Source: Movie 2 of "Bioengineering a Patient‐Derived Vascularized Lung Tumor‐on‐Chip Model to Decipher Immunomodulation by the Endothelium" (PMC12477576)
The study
The authors build a microvessel on a chip by lining a needle-moulded tube (about 200 µm wide) in collagen I gel with human lung microvascular endothelial cells, and embed other tumor cell types in the surrounding collagen.

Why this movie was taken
It is part of a feasibility test of a chip made from four primary cell types of one lung cancer patient (patient #14). Endothelial cells come from the healthy part of the resected lung and line the microvessel; cancer cells, cancer-associated fibroblasts and CD8+ T-cells come from the tumor and were put in the collagen. Live imaging began after the endothelial cells had adhered. Single panel centred on the microvessel, with collagen on both sides. Transmitted light, no fluorescent marker, so cell types are not colour-coded. Printed clock 0 to 90 min; 46 frames, so about 2 min apart. Scale bar 50 µm.

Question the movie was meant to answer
What do the endothelial cells of the microvessel look like, and how do they behave over time, in the four-cell-type chip?

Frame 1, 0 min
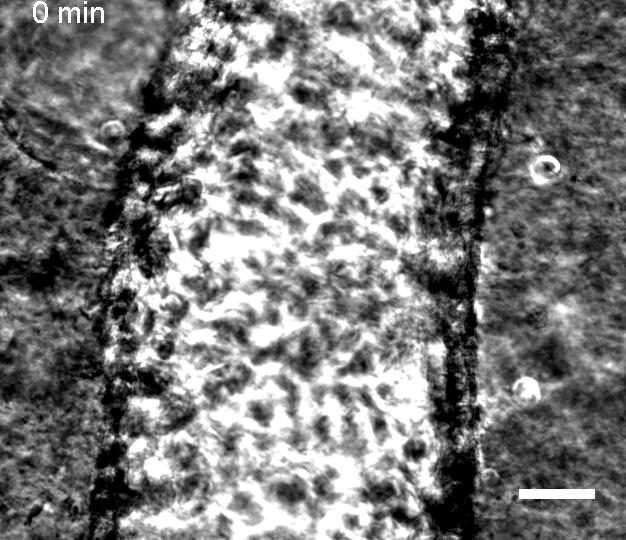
The patient's lung endothelial cells have settled on the collagen wall and cover most of it, building a lining between a hollow lumen and the tumor compartment. In a vessel, such cells grip the matrix through integrins, flatten, and join through VE-cadherin and tight junctions, forming a barrier that limits leakage and controls where T-cells adhere and cross. The movie asks whether endothelium from the healthy part of the lung forms and keeps such a lining beside its own patient's cancer cells, fibroblasts and CD8+ T-cells.

At clock 0 the tube is open and about 240 µm wide, and densely packed cell-sized patches, many 10–20 µm across, mottle its wall. Many cells look compact, with no shared alignment along the vessel, which fits cells that have attached but are probably still spreading. Refraction makes this contrast and the near and far walls may overlap, so junctions and small gaps cannot be judged.

The surrounding collagen is sparsely populated. Two rounded cells near one wall, about 18–20 µm across, are large for resting T-cells and may be cancer cells or unspread fibroblasts. A fainter rounded cell, about 15 µm across, lies close to the opposite wall; it could be an activated T-cell or a small tumor cell. A thin, elongated profile on that side could be a fibroblast. No cell is visibly crossing the wall.

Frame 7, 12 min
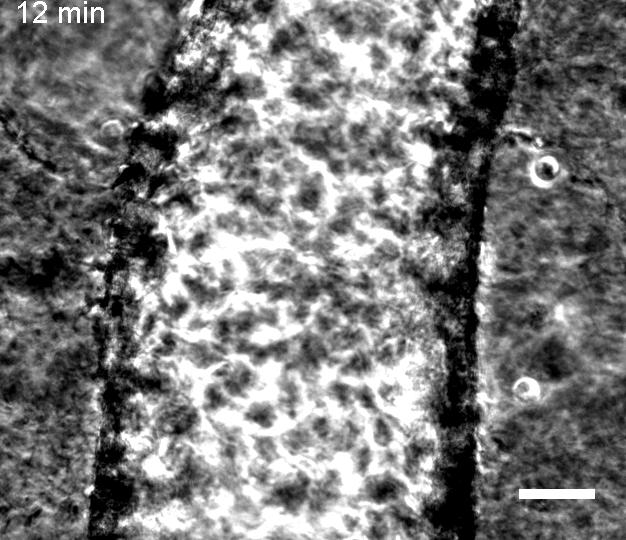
The endothelial cells are actively remodelling a lining that stays in place, and some already probe the collagen. Over 12 min the tube keeps its width, but the patches on its wall change outline gradually, and several clear areas between them narrow or break up as paler, broader patches occupy them. A compact clump beside one wall loses its sharp outline. This fits cells flattening and pushing out thin lamellipodia by actin polymerisation while new integrin contacts hold them to collagen. Neighbours sliding past one another could look similar, and a small focus drift, suggested by the altered rims of the rounded cells, may add to the change. No alignment along the vessel has emerged.

On the wall opposite the two large rounded cells, two short spikes about 15 µm long already point into the collagen from about 4 min, probably endothelial protrusions. The two rounded cells stay put. Beside the upper one, a thin, beaded process becomes clearer and links to the vessel wall by 12 min, while a fainter line lies on the cell's far side. It may be a fibroblast-like protrusion or an endothelial extension, but its origin is unresolved and part of it may have come into focus. No cell visibly crosses the wall.

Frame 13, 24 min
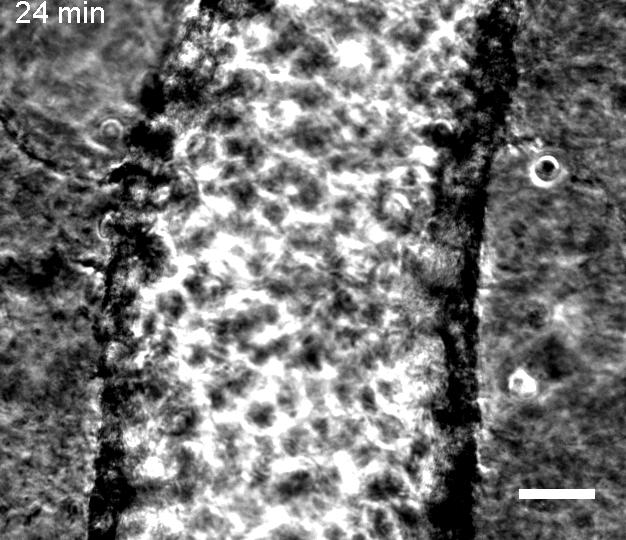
The endothelial cells keep rearranging within a lining that holds the tube's width, and some now round up or shift position instead of simply flattening. Long clear seams between patches gradually break up, leaving smaller, more evenly scattered patches, still without alignment along the vessel. From about 18 min, a rounded profile roughly 20 µm across emerges near one side of the lumen, and it persists with a curved, refractile rim. It could be an endothelial cell retracting by actomyosin contraction or rounding for division, or a loosely attached cell settling there. Similar arcs elsewhere along the wall mean a focus shift may contribute. No division is visible.

In the collagen, the lower rounded cell becomes angular and shifts by about 3 µm, evidence of active cortical deformation or early protrusion, while the upper one stays round. The beaded process beside the upper cell becomes shorter and fragmented, from retraction or loss of focus, so a stable contact with the vessel is not supported. On the opposite wall, one spike now reaches about 20 µm into the collagen while its neighbour has gone, and a small rounded bulge with a bright rim rises just above it from about 16–18 min. Below the lower rounded cell, a thin dark line also slants from the wall. No cell visibly crosses.

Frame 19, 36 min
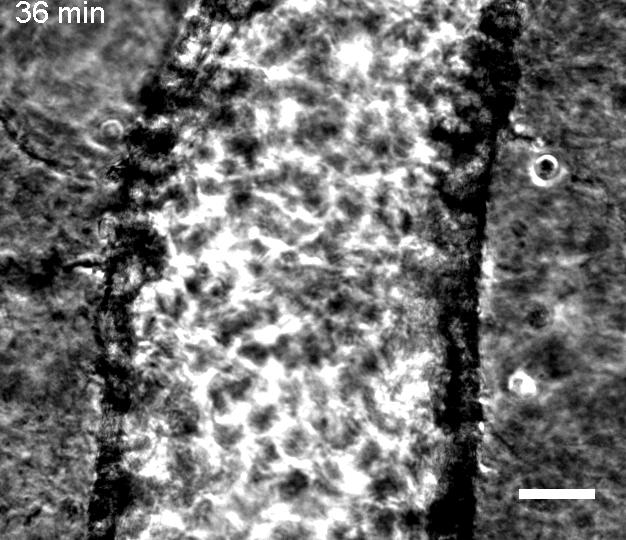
The endothelial lining continues to probe the collagen outward while its cells keep rearranging on a wall of nearly unchanged width. Beside the upper rounded cell, the beaded process becomes, from about 30 min, a more continuous thin strand rooted at the vessel wall. This weakens the earlier retraction reading and makes an endothelial origin more plausible, though a cell arriving from the collagen remains possible. On the opposite wall the spike grows to a tapering process nearly 30 µm long, and the rounded bulge above it persists. On the rounded cells' wall, below the lower cell, the slanting line straightens and extends about 20 µm into the collagen. These may be actin-driven protrusions testing the matrix; it is too early to call them sprouts, and focus may sharpen them.

Inside the lumen, the rounded profile loses its refractile rim between about 26 and 32 min, leaving irregular elongated patches. Respreading fits best; division is not resolved. Neighbouring patches keep changing outline without alignment along the vessel. Both large rounded cells in the collagen barely change, and no cell visibly crosses the wall.

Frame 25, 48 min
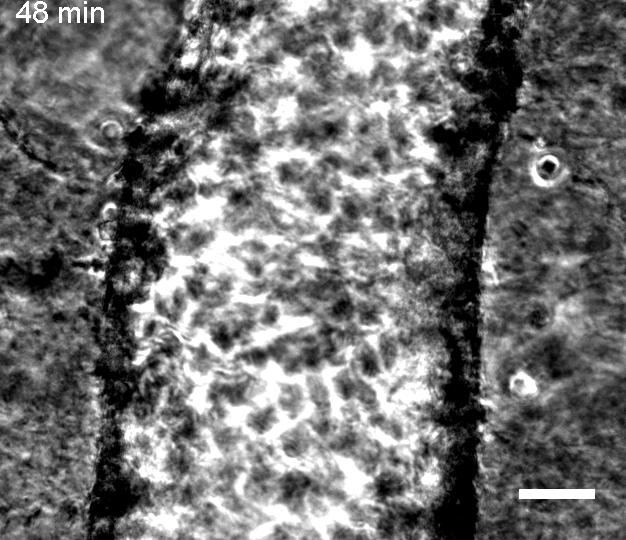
The endothelial lining's outward protrusions now look transient: cells test the collagen and withdraw rather than begin sprouts. The strand beside the upper rounded cell thins from about 40 min and loses its visible link to the wall, leaving only small beads near that cell. The slanting line lower on that wall shortens too. The opposite spike holds nearly 30 µm until about 46 min, then looks shorter and beaded, about 20 µm. Protrusions whose adhesions fail to mature typically collapse this way, though focus loss could mimic it. From about 40 min a second rounded bulge, about 10 µm across, joins the older one above the spike. The older bulge has lasted some 30 min, long for a membrane bleb, so a poorly spread cell is likelier. Between the two large rounded cells, a new curved bulge rises from their wall from about 38 min.

Within the lining, cells keep trading territory at nearly unchanged tube width. Patches beside one oblique clear seam merge into an elongated band while the seam lengthens to roughly 45 µm, and fine wavy lines sharpen nearby from about 42 min, possibly ruffling or folded cell edges. This suggests local pulling between neighbours, but whether the seam is a true gap is unresolved.

Both large rounded cells stay put, and no cell visibly crosses.

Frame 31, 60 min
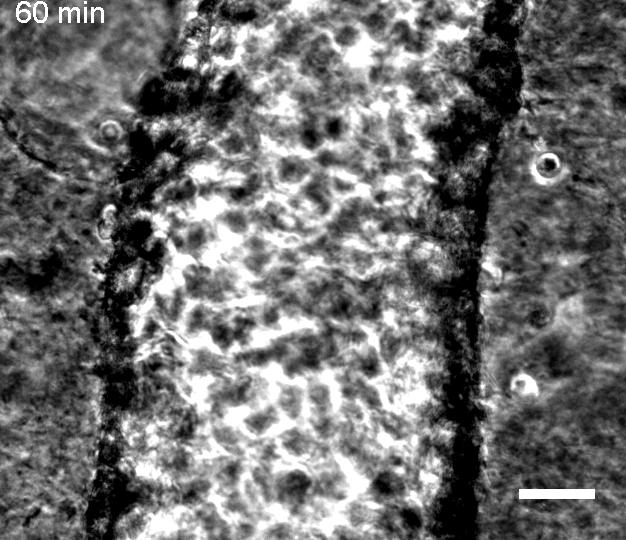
The endothelial cells keep reshaping, and some now draw into compact forms, so the lining has not settled into a uniformly flat sheet. In the upper lumen, one elongated dark patch resolves from about 54 min into two rounded spots, each roughly 12 µm across, that stand clearly apart by 60 min. Contraction or separation of two overlapping cells fits best. Division is possible, but no rounded mother cell or cleavage furrow is visible. Along the wall on the spike's side, material gathers into denser clumps, perhaps as cortical actomyosin pulls cells together, though refocusing may contribute.

The spike shortens and thickens by about 54 min and is only a stub under 10 µm by 60 min, which strengthens the reading of transient probing. The probing changes site: by 60 min a new thin process about 20 µm long leaves the opposite wall, further along than the upper rounded cell. The two bulges above the spike become one elongated bulge hugging the wall, more like a poorly spread cell reshaping than short-lived blebs, and the bulge between the two rounded cells now arches more than 10 µm into the collagen. The oblique seam persists at about 50 µm long and similar width, so neighbours neither close it nor pull it wider.

The tube's width nearly holds, both large rounded collagen cells stay put, and no cell visibly crosses.

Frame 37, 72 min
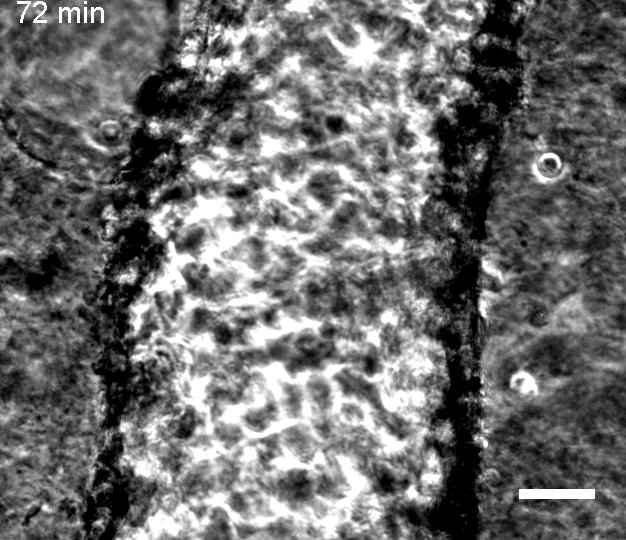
The endothelial cells now seem to pull on one another as they spread, with some flattening while others stay compact. Below the paired spots in the upper lumen, a straight, thin line appears at about 66 min and extends to roughly 50 µm by 72 min, crossing several patches. A taut cell edge or a process under actomyosin tension would look like this, although a collagen wrinkle coming into focus is possible, since focus shifts slightly at 66 min. The paired spots move no further apart, and one fades while the other stays dark. This weakens the division reading and fits two cells, one spreading.

The elongated bulge on the wall loses its smooth rim from about 64–66 min but stays in place, its surface now lumpy and changing from frame to frame. Small blebs on a cell that has failed to spread would look like this, and a damaged cell is possible. On the opposite wall, the bulge between the two rounded cells reaches about 14 µm into the collagen, while the thin process further along that wall, still clear at 66 min, is gone by 72 min. Below the oblique seam, the elongated band gathers into a shorter, denser patch.

The tube's width nearly holds, both large collagen cells stay put, and no crossing is visible.

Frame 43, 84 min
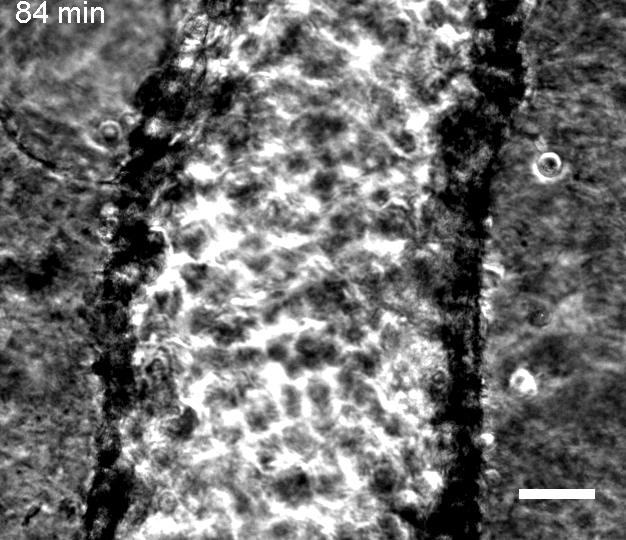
The endothelial cells still exchange contacts and territory, and the tension suggested at 72 min proves short-lived. The straight line across the upper lumen fades from about 76 min and is lost by about 80 min, as if a cell edge or process released or relaxed, though defocus could also hide it. The paired spots above it merge into one broader, paler patch, which further weakens division and fits neighbouring cells spreading or overlapping. Nearer the opposite side, a curved edge sharpens beside a compact cell from about 80 min, so new boundaries form as others dissolve.

Along both outer wall edges, small rounded bulges become clearer from about 78 min, and some shrink again within minutes, as blebs or brief protrusions would. The two larger bulges behave differently. The one between the rounded cells still reaches about 14 µm into the collagen, and the lumpy one on the opposite wall keeps its place, so both look more like poorly spread cells than blebs. By 84 min a thin spike about 15 µm long reaches from a new site on that wall toward the elongated profile in the collagen; renewed probing is plausible, but contact is unproven.

The tube's width nearly holds, both large collagen cells stay put, and no crossing is visible.

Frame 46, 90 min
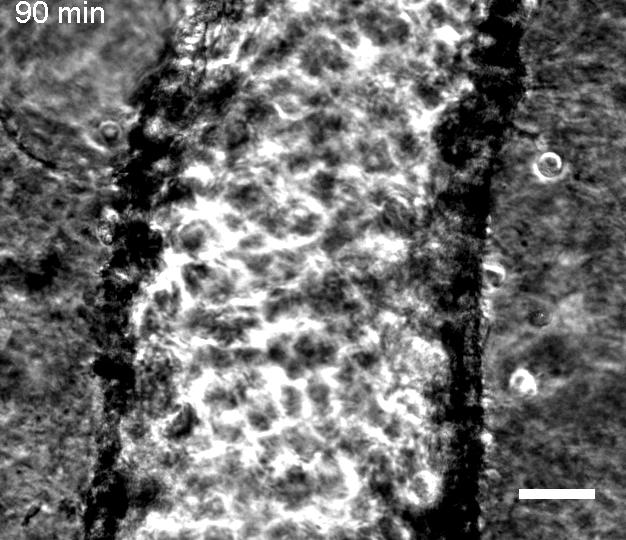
The endothelial cells end the movie still remodelling their contacts within a lining that holds its place. In the upper lumen, a compact cell with a curved rim loses its outline by 86 min, while a crescent-shaped edge sharpens nearby and a longer curved boundary comes to frame neighbouring patches. Cell margins are probably ruffling and re-forming over minutes, although focus shifts may reveal some of them. Near one wall, low in the lumen, a rounded profile about 20 µm across gains a clear rim, so compact or rounding cells persist.

The spike toward the elongated profile is no longer evident from 88 min, again a brief probe. The strand beside the upper rounded cell regains a faint link to the wall, so that site may be probed repeatedly. Lower on that wall, the long-standing bulge closes into a rounded profile of about 15 µm, large and long-lived for a simple bleb and perhaps a poorly spread cell.

Across 90 min, the wall segment beside and beyond the upper rounded cell bows outward by roughly 5–8 µm, and the collagen next to it, with that cell, is carried about 1.5 µm the same way. The lining or fluid pressure inside the tube may be pushing on soft gel there. Otherwise the patient's endothelium keeps a dynamic lining without alignment, established sprouts or visible crossing; barrier tightness remains untested here.

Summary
The patient's endothelial cells line a collagen tube that stays open at about 240 µm. Such linings hold by integrin grip on collagen and cadherin-based junctions, while actin and myosin let cells spread and trade territory; none of these molecules is visible here. At 0 min the wall is already largely covered by compact, unaligned cells. By 24 min their outlines have changed and a rounded profile has appeared in the lumen; it loses its rim by about 32 min, probably by respreading. Near 48 min a dense band forms beside an oblique clear seam, then gathers into a shorter patch by 72 min. A thin straight line present around 66–76 min suggests brief tension. Thin processes extend outward from about 4 min; the longest grows to nearly 30 µm by about 36–46 min and is a stub by 60 min. Others appear at 60–66 and 84 min, as in transient matrix probing that shifts from site to site, although focus changes may contribute. Two bulges on the outer walls, by contrast, persist to the end. Two large rounded cells in the collagen barely move. At 90 min the lining is still remodelling, one wall segment has bowed outward by roughly 5–8 µm, and there is no established sprout or visible crossing.

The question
The movie answers this partly. The endothelial cells look like a dense mosaic of compact and flatter cells covering most of the tube wall, without alignment along the vessel (0 and 90 min). They behave dynamically: outlines change throughout (0 to 24 min), neighbours regroup around the seam (48 to 72 min), and short processes come and go at the wall (12, 36, 60 and 84 min). The tube keeps its width to within about 5%, so the lining coexists with the tumor compartment for 90 min. Individual borders, true gaps, junctions and barrier tightness cannot be judged from refraction alone, and with no control chip, effects of the other cell types remain unknown.

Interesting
1. Some cells hold position while neighbours rearrange. Several patches low in the lumen are recognisable from 24 to 90 min, whereas many in the upper lumen change. Adhesion or junctions may mature unevenly. Confidence is moderate, because near and far walls overlap. Test: confocal imaging of labelled VE-cadherin and paxillin with cell tracking.

2. A bulge on the outer wall beside the large collagen cells emerges at about 38 min, reaches about 14 µm into the collagen by 72 and is rounded to about 15 µm at 90. On the opposite wall, a bulge first seen at about 18 min becomes elongated and lumpy and also lasts to 90 min. They could be poorly spread or damaged endothelial cells, or tumor-compartment cells at the vessel; both outlast typical blebs. Confidence is high that they persist and change shape, low on identity. Test: label each cell type and image longer in three dimensions.

3. The clearest rounded cells in the collagen show almost no migration, although human CD8+ T-cells can migrate through collagen gels (PMC10928223). In the paper's companion movie of collagen-embedded cells, several rounded cells also stay within about 4 µm for 8 h. These cells may be cancer cells, unspread fibroblasts or inactive T-cells. Confidence is high for immobility, low for identity. Test: CD8 and viability labelling with tracking.

